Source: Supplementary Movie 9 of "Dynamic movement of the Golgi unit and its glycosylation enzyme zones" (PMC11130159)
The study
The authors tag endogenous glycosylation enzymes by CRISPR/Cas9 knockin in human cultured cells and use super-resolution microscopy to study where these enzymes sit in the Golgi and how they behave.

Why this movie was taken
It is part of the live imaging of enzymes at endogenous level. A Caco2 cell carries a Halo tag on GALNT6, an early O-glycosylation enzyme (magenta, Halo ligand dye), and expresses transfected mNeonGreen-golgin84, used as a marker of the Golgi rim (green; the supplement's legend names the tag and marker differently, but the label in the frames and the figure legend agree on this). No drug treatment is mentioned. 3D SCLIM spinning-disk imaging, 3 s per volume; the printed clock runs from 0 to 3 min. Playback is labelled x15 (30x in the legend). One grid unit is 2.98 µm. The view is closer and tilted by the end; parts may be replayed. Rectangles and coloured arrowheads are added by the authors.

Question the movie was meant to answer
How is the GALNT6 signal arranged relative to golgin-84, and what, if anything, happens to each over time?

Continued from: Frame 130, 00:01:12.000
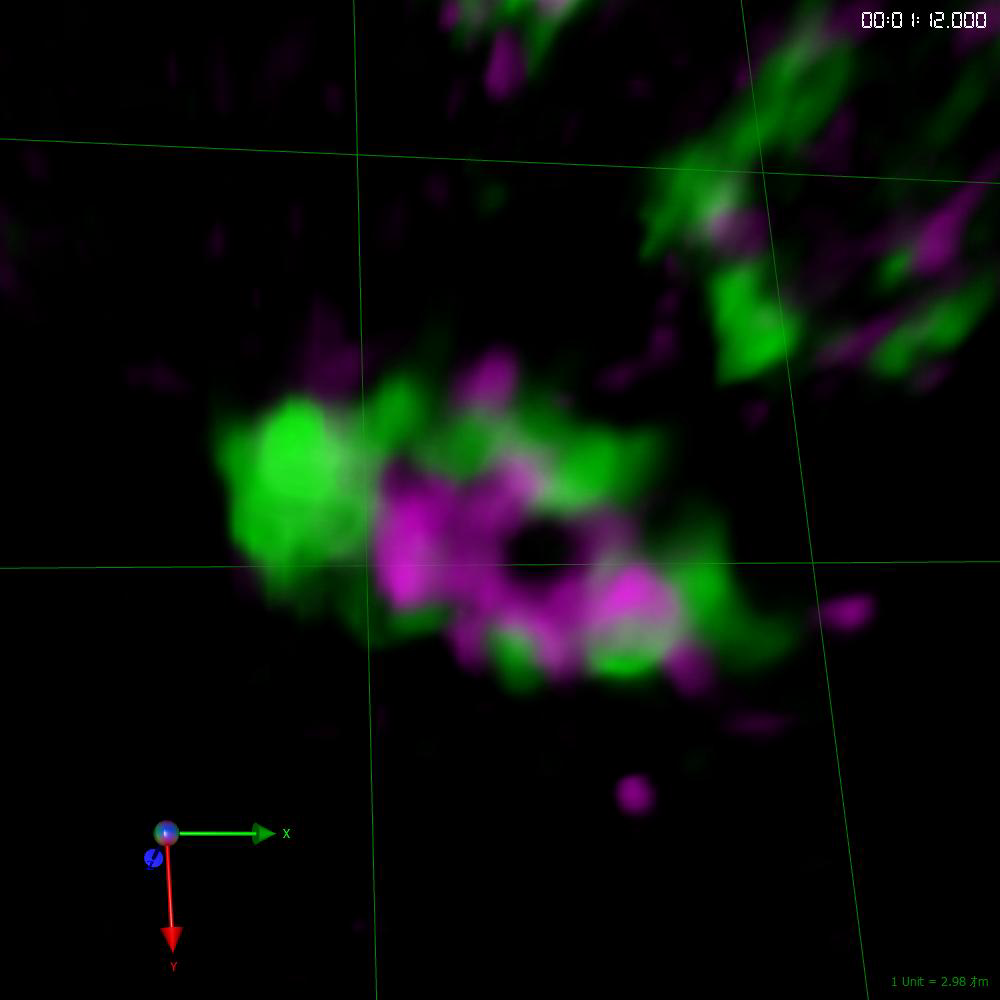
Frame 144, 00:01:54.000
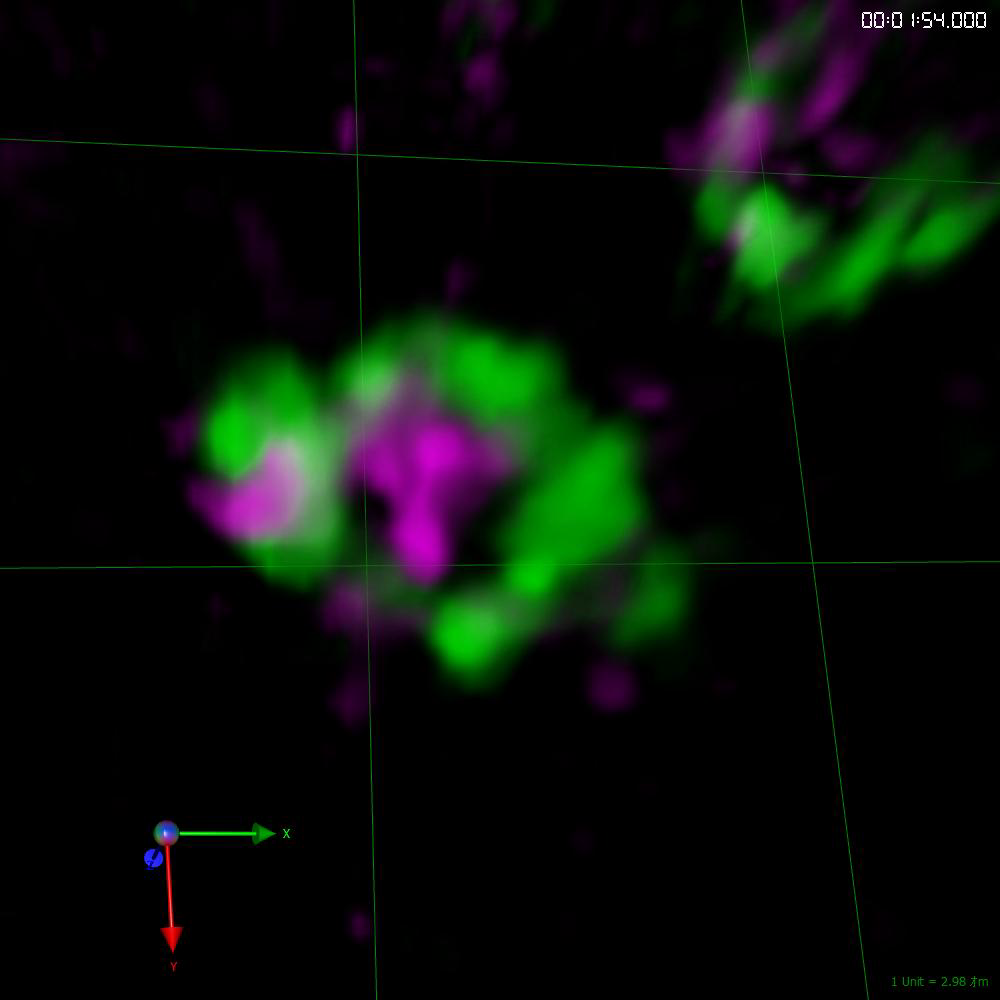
The oval Golgi unit keeps switching between ribbon and ring, stretching only partly at 1:24 and 1:39 and never regrowing its long arm, which suggests one flexible, probably continuous membrane system that reshapes repeatedly. GALNT6 forms a mass against the near end at 1:18 and a broad band by 1:27. By 1:33 the unit rounds up, golgin-84 encircling a gap 0.4–0.6 µm wide with GALNT6 patches along its inner side. It opens again by 1:39. At 1:45 its GALNT6 falls briefly to less than half, more than golgin-84 does, and recovers by 1:48; tilting or spreading fits this, whereas bleaching would not reverse. By 1:54 a GALNT6 knot about 0.7 µm long sits inside a nearly continuous golgin-84 border. Curling, turning and lateral enzyme flow could all contribute. The large neighbour also shows GALNT6 inside a golgin-84 border at 1:48.

The near end again carries a GALNT6 patch on its outer edge at 1:54, so its enzyme content fluctuates and golgin-84 does not always lie outside.

A golgin-84 body is beside the far end from 1:21, with GALNT6 next to it at 1:27. It comes about 0.6 µm closer by 1:33, then retreats without visible fusion. It could be a fragment of the lost arm, keeping breakage possible, or an independent unit moved by motors.

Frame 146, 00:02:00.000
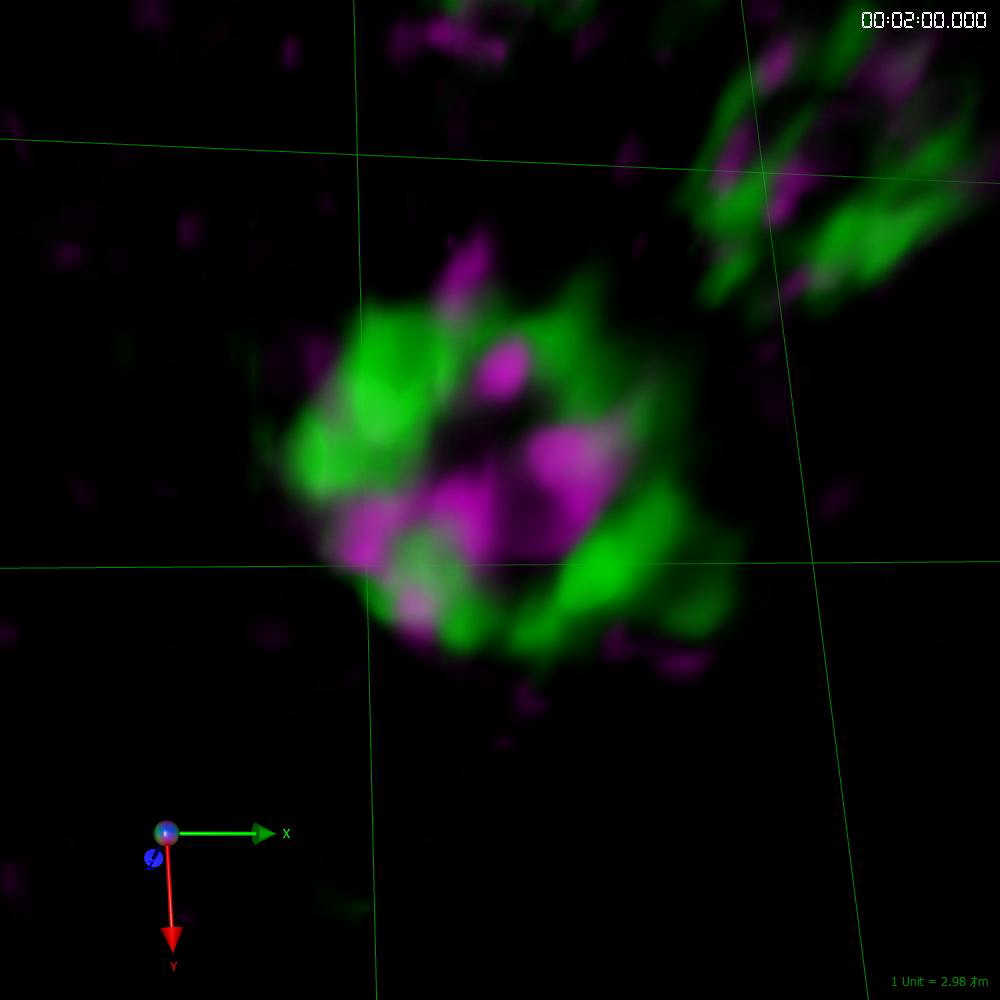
The oval Golgi unit draws its near end back into the body and becomes more compact. The notch between them closes, and the near end moves inward by about 0.4 µm, mostly after 1:57. Relaxing membrane tension or curling could produce this, as could turning of the stack.

The GALNT6 knot dims and divides into two patches across a dark gap by 1:57, while a golgin-84 lobe lies beside it inside the unit. By 2:00 brighter GALNT6 patches form a broken band below the gap, with one spot on its other side. The dimming is thus reversible, which fits enzyme redistribution or reorientation better than bleaching.

The band now reaches the outer edge near the former near end, through a break in golgin-84. This supports, without proving, membrane continuity between that end and the core, and again shows that the golgin-84 border is incomplete. A GALNT6 projection about 0.3 µm long extends beyond the opposite border; it could be a tubule or a touching carrier, and no detachment is visible.

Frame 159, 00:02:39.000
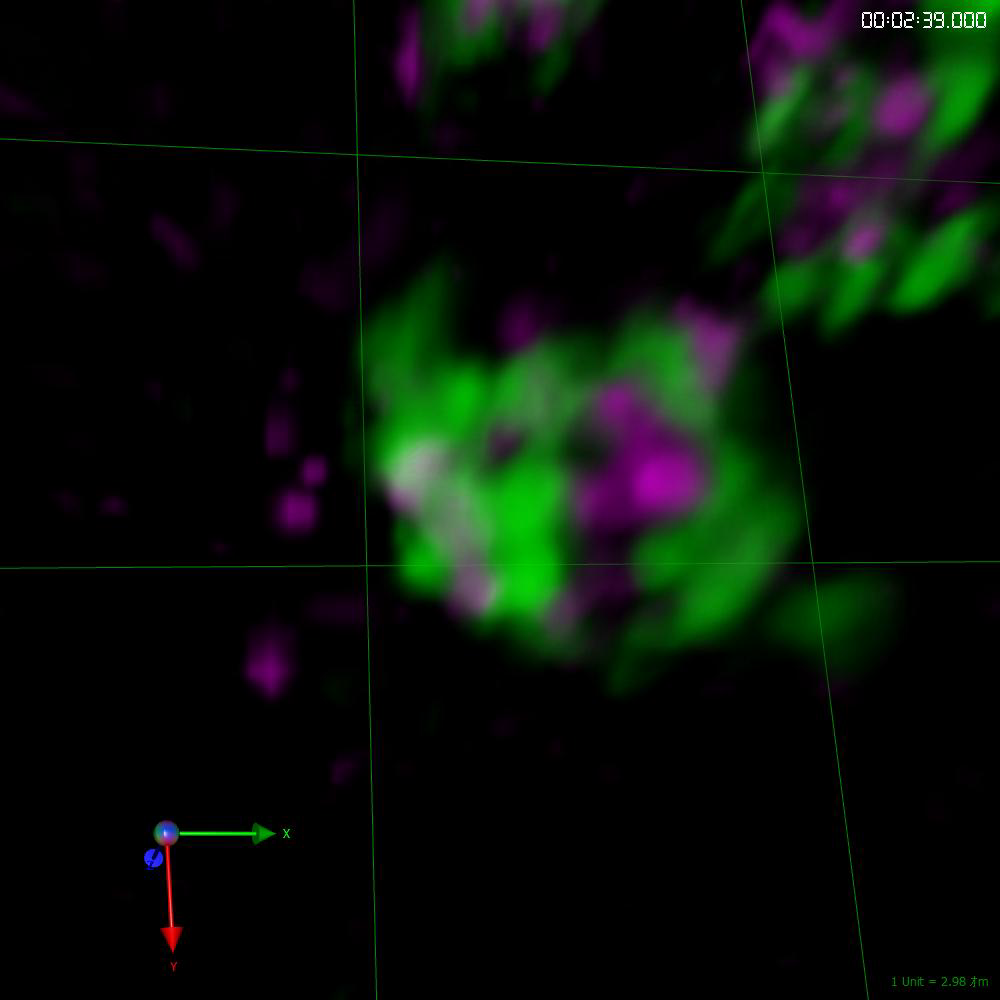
The oval Golgi unit stays mostly compact, apart from a brief opening at 2:15, so the relaxed state outlasts the earlier quick recoils, while its GALNT6 keeps rearranging. At 2:06 golgin-84 forms a broken ring with GALNT6 patches inside and in its gaps. GALNT6 drops to little more than half at 2:09, with golgin-84 unchanged, forms a wedge by 2:12 and is fully back by 2:15, so the enzyme was hidden or spread rather than lost. It is a weak band beside a brighter spot at 2:21 and a narrow streak at 2:27. By 2:33 it is a bright mass about 0.8 µm long, reaching toward an opening in the border. Lateral flow within connected cisternae could contribute, but concentration this fast probably also needs folding or turning.

By 2:39 a golgin-84 partition separates a GALNT6 core from a strip overlapping golgin-84 on the opposite flank. Golgin-84 thus also lies within the unit, perhaps marking rims between folded or neighbouring stacks.

The GALNT6 projection is gone by 2:03. A golgin-84 body stands apart from the far flank at 2:03, nearly touches it at 2:06 and 2:18, and is separate again from 2:21, with GALNT6 beside it at 2:33. It behaves like the body that came and went earlier, a small neighbour that approaches repeatedly; it ends close to the unit without clear fusion.

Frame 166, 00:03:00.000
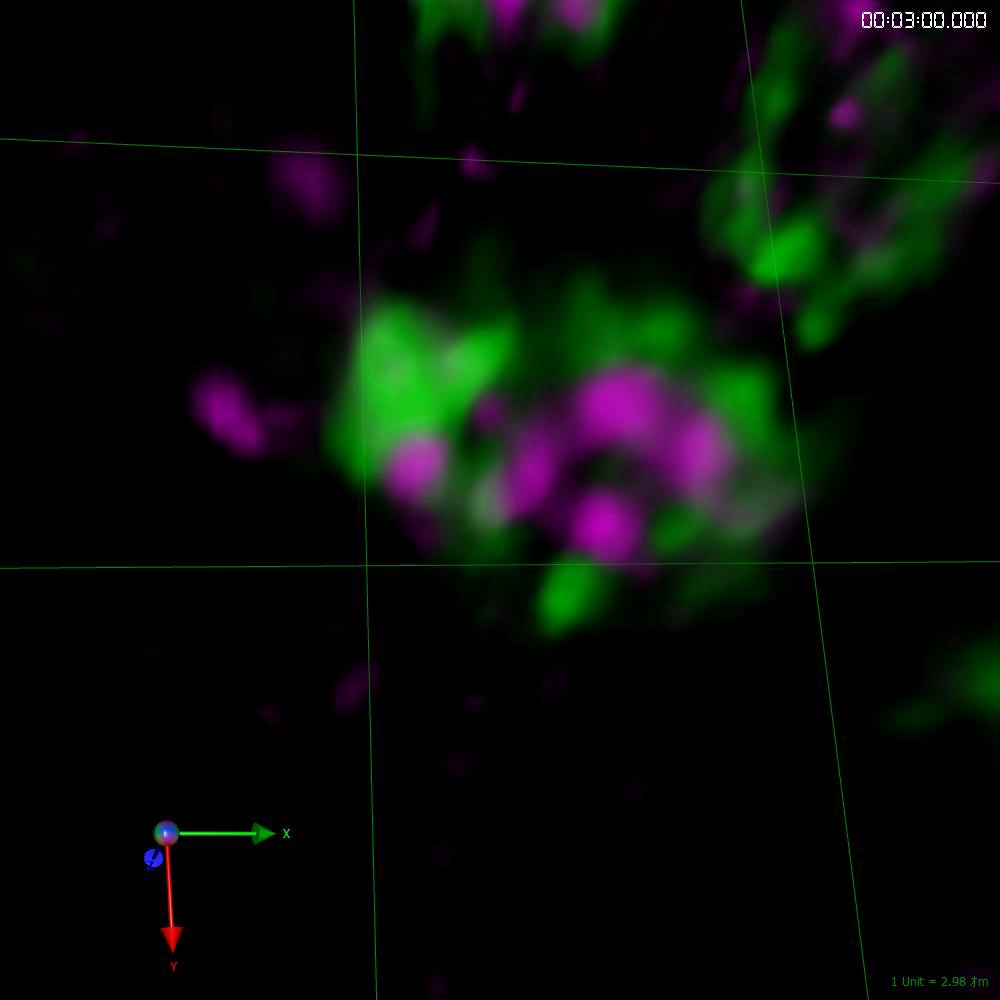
The oval Golgi unit keeps a compact golgin-84 outline, apart from a brief extension at 2:45, while its GALNT6 is repeatedly regrouped. The enzyme surrounds small gaps at 2:42, gathers into a bright mass nearly 1 µm across near one end at 2:45, thins to narrow patches by 2:51, then forms three large patches by 2:57. Flow within connected cisternae, folding and turning could all contribute. These swings are too fast and reversible for bleaching, but the unit ends with about half the GALNT6 signal it had at zero, like the other units, so bleaching probably explains the overall fading.

At 2:45 the nearby golgin-84 body appears continuous with the unit and carries GALNT6 spots, but this extension is gone by 2:48. Brief fusion, docking or a retracted arm would fit. A GALNT6 strand lies along the outer flank at 2:54 and a detached streak is nearby at 3:00; they could be one carrier, but no budding is visible.

At 3:00 GALNT6 patches ring a gap about 0.3 µm wide, inside broken golgin-84 lobes. The unit is again about 2 µm long. The enzyme zone and rim thus stay mostly adjacent while both reshape.

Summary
The Golgi units of this Caco2 cell carry near-native GALNT6, which starts mucin-type O-glycosylation, and transfected golgin-84, a rim tether. From 0:00 to 3:00 GALNT6 mostly occupies patches, bands or cores beside or inside an incomplete golgin-84 border, while both change pattern between 3 s volumes. Units also make and break contacts: one touches the central cluster from about 0:42, sits on it until 1:09, reaches it once more by a thin strand at 1:15 and is away by 1:21. A golgin-84-rich link between two units contains GALNT6 patches by 1:54–2:03. Both markers fade to about half over the three minutes, most likely by bleaching.

The close-up replays the same three minutes for one oval unit, about 2 µm long at rest. It goes from a cup with a broad enzyme core (0:00) to a strip (0:12), a ring (0:27) and a long beaded ribbon over 3.5 µm long (0:57), then shortens abruptly (1:12). It stays mostly compact afterwards, ending with GALNT6 patches around a gap inside golgin-84 lobes (3:00). Membrane tension, motor pulling and enzyme flow within connected cisternae probably contribute, but turning of the stack could explain part of this.

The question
The movie answers the question partly. The arrangement is fairly clear: GALNT6 lies mainly in interior zones, with golgin-84 around or between them and overlap at contacts. Golgin-84 is brightest 0.1–0.3 µm inside the edge of a unit and GALNT6 at 0.3–0.5 µm, and this order holds throughout the three minutes. The border is incomplete, and the order sometimes fails: at 0:57 GALNT6 lies on the outer edge and alternates with golgin-84 along the ribbon.

Over time, GALNT6 patches gather, split and shift within seconds, and golgin-84 lobes and arms also reshape, yet the two do not blend. The slow loss of signal says little about the enzyme, because all units fade, but the rapid dips that reverse within 3–6 s are real rearrangement or turning. Whether enzyme moves through membrane, or the unit folds and turns, remains unresolved at 3 s per volume with poorer axial resolution.

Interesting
First, the oval unit extends and recoils repeatedly, its arm withdrawing about 1 µm or more between 1:09 and 1:12. This could be motor pulling against membrane tension. I am confident that it shortens, but less so of the cause, because the arm may have broken off. In the authors' nocodazole movie golgin-84 outlines change much less between volumes, which fits a need for microtubules, but that is another cell with different display and no GALNT6. Faster imaging of both markers with labelled microtubules, with nocodazole or dynein inhibition, would test it.

Second, units touch and separate, and GALNT6 appears along a link that was mainly golgin-84 at 1:33. Enzyme may be shared between units through transient bridges. Confidence is moderate for contact and low for transfer: the unit that docked does not lose clearly more GALNT6 at separation than the field does. Photoactivating GALNT6-Halo in one unit, or bleaching it and watching recovery, would test continuity.

Third, small bodies come and go. A golgin-84 body leaves the oval unit at about 0.4 µm/s between 0:33 and 0:36, and small GALNT6 structures without clear golgin-84 appear near units, such as the streak at 3:00. The latter could be carriers or tubule tips; confidence is low, since none is seen to bud. Faster tracking with COPI and Rab6 markers, plus correlative electron microscopy, would identify them.

